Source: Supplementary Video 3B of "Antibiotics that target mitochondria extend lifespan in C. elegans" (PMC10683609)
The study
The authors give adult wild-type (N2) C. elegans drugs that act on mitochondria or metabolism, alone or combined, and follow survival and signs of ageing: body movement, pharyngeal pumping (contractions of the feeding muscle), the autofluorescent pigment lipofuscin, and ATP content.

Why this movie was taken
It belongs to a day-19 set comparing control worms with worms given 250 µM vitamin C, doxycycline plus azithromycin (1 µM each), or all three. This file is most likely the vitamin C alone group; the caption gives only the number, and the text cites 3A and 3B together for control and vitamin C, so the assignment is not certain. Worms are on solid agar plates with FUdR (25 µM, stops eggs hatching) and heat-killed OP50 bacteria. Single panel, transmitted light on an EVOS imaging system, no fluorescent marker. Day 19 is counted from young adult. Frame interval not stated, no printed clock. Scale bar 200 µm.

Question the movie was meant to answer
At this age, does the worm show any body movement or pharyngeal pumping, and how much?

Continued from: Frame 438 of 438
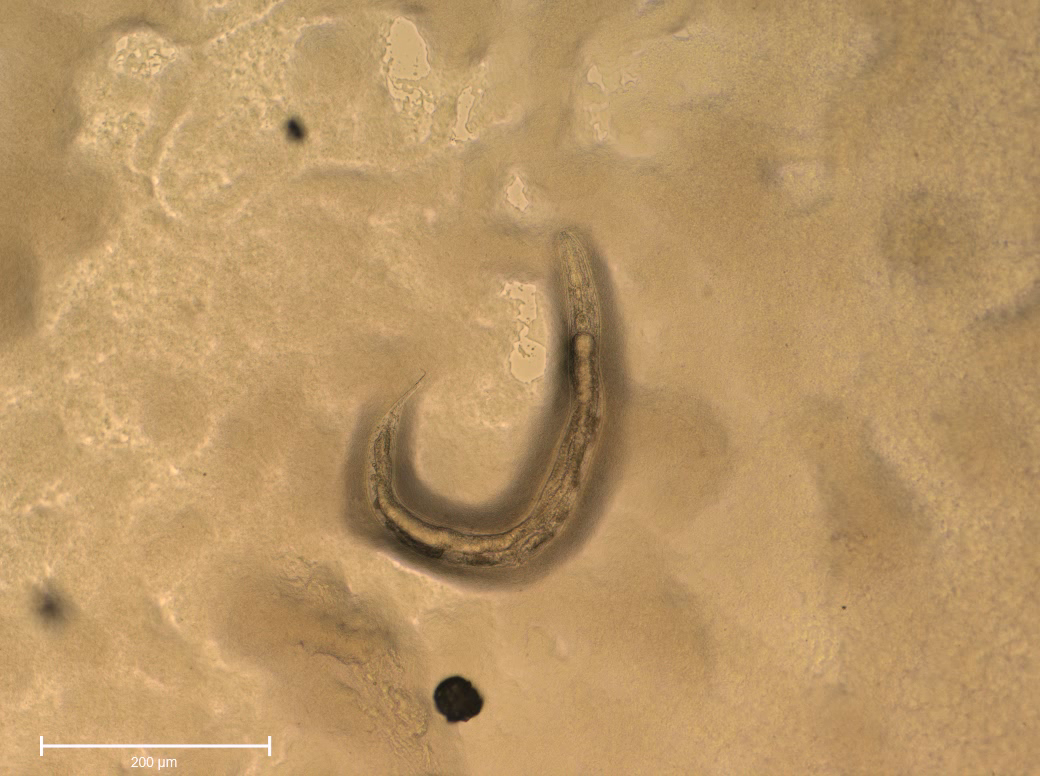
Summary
Crawling in C. elegans depends on motor neurons that make body-wall muscle contract on one side and relax on the other, against a pressurised cuticle. Feeding depends on the pharynx, a separate muscular pump with its own nervous system. Both need ATP and calcium cycling, and both are known to weaken with age.

From frame 1 to frame 438, this worm showed no detectable output from either system. The head, hook-like body bend and thin tail tip kept their positions in every frame, to within a fraction of a micrometre. Both pharyngeal bulbs and the grinder can be seen, and neither bulb contracted. The front of the intestine stayed fixed behind the pharynx, with no visible movement of gut contents, body shortening or tissue breakdown. The cuticle and surrounding water film could probably hold this posture without muscle activity. Elapsed time is unknown because the frame interval is not stated. Quiescence, neuromuscular failure and death therefore remain possible.

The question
The movie answers the question for this one animal and recording: no spontaneous body movement and no pharyngeal pumping. Frames 1, 68, 233, 343 and 438 show it by their matching head, body, tail and pharyngeal-bulb positions, and no frame between them departs from this. The pumping answer has two limits: motion below about half a micrometre (about a micrometre in the opening frames) or shorter than a frame would escape, and because the duration is unknown, zero pumps cannot be turned into an upper limit on the rate. In the same day-19 set, the worm in 3A, probably the control, is equally still, while the worm in 3C crawls and the one in 3D bends one end of its body. With one worm per movie and an uncertain group for this one, no drug effect follows. The movie cannot show whether the worm could respond to touch or was alive.

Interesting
1. The scale bar probably makes the worm look too small. By the bar it is about 0.54 mm long, with about 90 µm from head to intestine. Other adults in the study measure only 0.6-0.7 mm, and egg-like ovals in one of its other movies measure about 28 by 17 µm, when C. elegans eggs are usually about 50 by 30. A correction of about 1.75 would give an ordinary adult near 0.95 mm. I am fairly confident, and a stage micrometer would test it.

2. The intestine probably shows ageing atrophy: a broad bright lumen in front and again toward the rear, thin granular walls, dark clumps, and clear gaps beside the body wall. Fourteen-day-old hermaphrodites in other work have a thinned intestine, an enlarged lumen and yolk pools in the body cavity (PMC6108400). My confidence is moderate, because refraction could mimic part of it and the gonad confuses the mid-body. High-magnification Nomarski imaging of gut-wall and lumen width would test this; a swallowed dye would not work in a worm that isn't pumping.

3. Locomotion and feeding are silent together. This could reflect sleep-like quiescence, a general loss of neuronal drive (pumping stops when the whole nervous system is silenced, PMC4791602), body-wide energy failure or death. The shared silence is secure, its cause unknown. Touch testing, longer recording with a known frame rate, and calcium and ATP reporters in matched worms would help separate these.

